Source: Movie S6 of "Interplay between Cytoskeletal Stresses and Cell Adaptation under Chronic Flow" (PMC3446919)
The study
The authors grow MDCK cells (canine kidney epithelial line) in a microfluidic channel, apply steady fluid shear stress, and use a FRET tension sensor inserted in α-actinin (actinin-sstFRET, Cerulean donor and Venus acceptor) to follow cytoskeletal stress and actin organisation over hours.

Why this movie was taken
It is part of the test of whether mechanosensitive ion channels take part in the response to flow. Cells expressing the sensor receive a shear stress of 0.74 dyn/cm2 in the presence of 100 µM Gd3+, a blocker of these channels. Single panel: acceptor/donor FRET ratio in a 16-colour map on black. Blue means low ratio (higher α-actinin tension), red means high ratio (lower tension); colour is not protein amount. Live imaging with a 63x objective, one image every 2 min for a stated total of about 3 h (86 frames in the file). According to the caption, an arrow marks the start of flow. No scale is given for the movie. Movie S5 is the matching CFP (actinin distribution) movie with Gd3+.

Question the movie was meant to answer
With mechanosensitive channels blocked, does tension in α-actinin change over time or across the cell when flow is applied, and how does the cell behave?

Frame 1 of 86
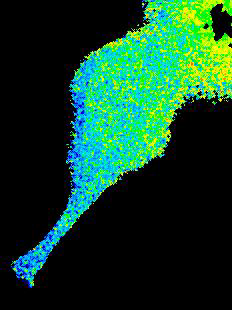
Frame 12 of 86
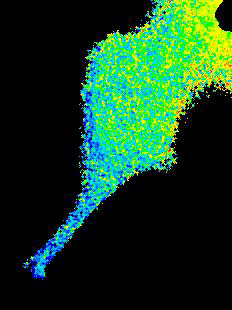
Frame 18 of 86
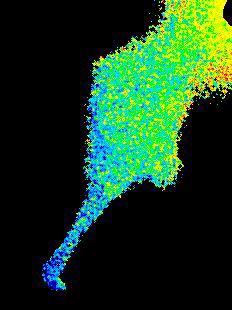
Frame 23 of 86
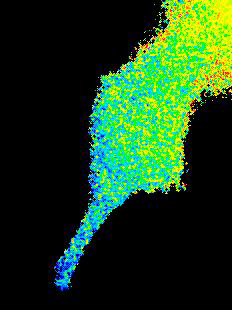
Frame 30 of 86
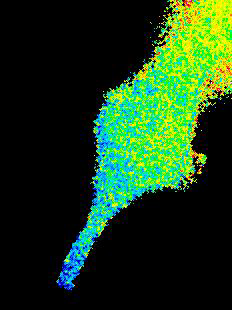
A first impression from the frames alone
The sign of the edge ratio tends to follow which way the edge faces, which challenges the tensed-arc reading. Seen: the long margin, the arch rim and the outer edge of the late lobe have low-ratio pixels. The flank opposite the long margin and the upper edge of the far shoulder often have high-ratio pixels. From about frame 56 two concave arcs meet at the corner opposite the tail, yet the arch on the tail side has a low rim and the arc on the flank side does not. If concavity between anchors meant loaded α-actinin, both should read low. Inference: a subpixel offset between the Cerulean and Venus images would make opposite-facing edges differ in sign, and could explain part of the low rim the notes take as tension. Against a pure artefact: the arch rim is weak early and clearer from about frame 41, and the neighbour's edge facing the same way as the arch often reads high.

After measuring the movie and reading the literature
Cell-edge tension colours partly reflect camera-channel offset
In all three tension-sensor movies the colour of a cell edge depends on the direction it faces more than on how it curves, and in two of the three (one clearly, one weakly) the edge of the nucleus points to a small offset between the two camera channels as a partial cause.

The colour at a cell's edge in these movies is read as tension in alpha-actinin. The first reader saw that its sign follows the way the edge faces and suspected a small offset between donor and acceptor images. The raw channels are not published, so the direct test, re-registration, cannot be run; what follows is indirect.

The observation holds. In S6, edges facing up or right read high and edges facing left or down read low; direction explains 21% of the variance among 860 edge segments and curvature none. The arch rim is flat in frames 1-22, then low, while the flank meeting it stays high. A simulated compression control does not produce this. All 3 ratio movies show such a dipole: lower-left in S2 under flow, right in static S4. S2 and S6 share the drawn flow direction but not the dipole, and S4 has no flow, which does not fit a simple flow response.

A more specific test lies inside the cell. A nucleus is dark in CFP, so brightness rises outward there while it falls outward at the cell edge. An offset must give the nuclear rim the opposite polarity; tension has no reason to. This is seen in 2 of 3 movies, clearly in S2 and weakly in S6, and is absent in S4. A fit made only on the interior predicts edge contrast with slopes of 1.07 (S2) and 1.01 (S6), though with r of 0.71 and 0.49; mismatched CFP frames remove most of it. From the plotted ratios the offset would be about half a pixel in S2 and a fifth in S6 (inference). The Methods say only that images were 'aligned'.

Much speaks against offset as the whole cause. In S6 it predicts 67-105% of the late arch rim but also an early one that is not there, and it misses the long margin, the flank and the neighbour's edge. The interior coefficient drifts. The right-left part follows a broad ratio gradient, strong in S6 and S4 and weak in S2, which may be shading, haze or real. A small curvature term in S2 favours the arc reading and one in S4 opposes it.

Commitment: the low arch rim in S6 is not safe evidence of a loaded arc; channel offset is a probable partial cause in S2 and S6, and the cause in S4 is unknown. The paper neither reports nor plots edge sign. Offset rims are an ordinary hazard of ratio imaging, so this is a caution about three maps, not new biology. Raw two-channel images or bead calibration would settle it.

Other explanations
1) Concave arc under load lowers the ratio (tensed-arc reading). Against: S6 curvature term null, residual correlation with curvature -0.04/-0.05; S4 term has the opposite sign (-0.24 [-0.32,-0.16]: concave reads higher). For: S2 term favours it (+0.16 [0.06,0.25], but R2 0.008); the S6 arch rim appears only from about frame 23, which a fixed offset does not predict. As main cause of the S6 arch rim: 0.15; a smaller part is not excluded.
2) Flow-polarised alpha-actinin tension. For: S6 flow is drawn downward, up-facing edges read high, up term grows 0.12 to about 1.0. Against: S2, same drawn flow, has the opposite vertical sign (-0.50); static S4 has a dipole (0.54,0.23); rim polarity reverses in S2 and S6. S6 is blocked by Gd3+ and S2 is not, so they are not a pure repeat. 0.1.
3) Shading, dual-view illumination gradient, or haze from the bright neighbour. For: ratio rises to the right (1.49 S6, 0.99 S4; weak in S2, 0.35 with s.d. 0.26). Against as sole cause: over about 7 px it gives only about 0.1 level. Contributor to the right-left part of S6 and S4: 0.6; untested directly.
4) Background-subtraction error: same sign on all edges; constant -0.03 S6, 0.07 S4, 0.45 S2, so a part of S2 only.
5) Colour coding/compression: simulated control flat; real codec not known. Under 0.05.
6) Real ratio asymmetry, long margin versus flank: not excluded, 0.3 as a part.

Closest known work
Nearest opened: PMC8418531 (keyword passages). Same: cell-edge values in FRET ratio images are prone to artefact, and dual-port donor and FRET images are aligned by a bead-derived transform. Differs: its artefact is noise/background division, not a direction-dependent dipole. Left as new: only the application to these movies and the edge-versus-nuclear-rim polarity check. PMC5954143 (keyword passages): uncorrected chromatic shift may lead to incorrect conclusions; general multicolour imaging, nothing on FRET ratio in the passages returned. PMC5864927 (keyword passages): related alpha-actinin probe, quad-view, 'aligned' in ImageJ; higher tension upstream after fast shear pulses (23 dyn/cm2) in astrocytes, a change in time rather than a standing edge rim. PMC10482382 (search abstract only): actin cables at concave edges, background to the arc rival. That misregistration gives opposite ratio rims is established knowledge in ratio imaging; my searches returned no open paper stating it.

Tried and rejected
Nearest-colour decoding: codec control gave a false edge offset of 0.56-1.12 levels; replaced by hue decoding. First nuclear-rim segmentation found 37 frames in S6 and none in S4, with a mixed S6 pattern; redone with a looser threshold, 75, 85 and 51 frames, a choice made after seeing the first result. S4 interior vector (-0.61,-3.1) not accepted as an offset: direction 79 against 47 deg at the edge, r 0.32, slope 0.60, nuclear rim null. An S6 vector fitted on the edges themselves (-1.51,-2.56) gives r 0.63, but is circular and not used as evidence. S1 has 76 frames against 85 in S2; frames were matched by mask overlap (mean 0.956), late S2 frames all falling on the last S1 frames.

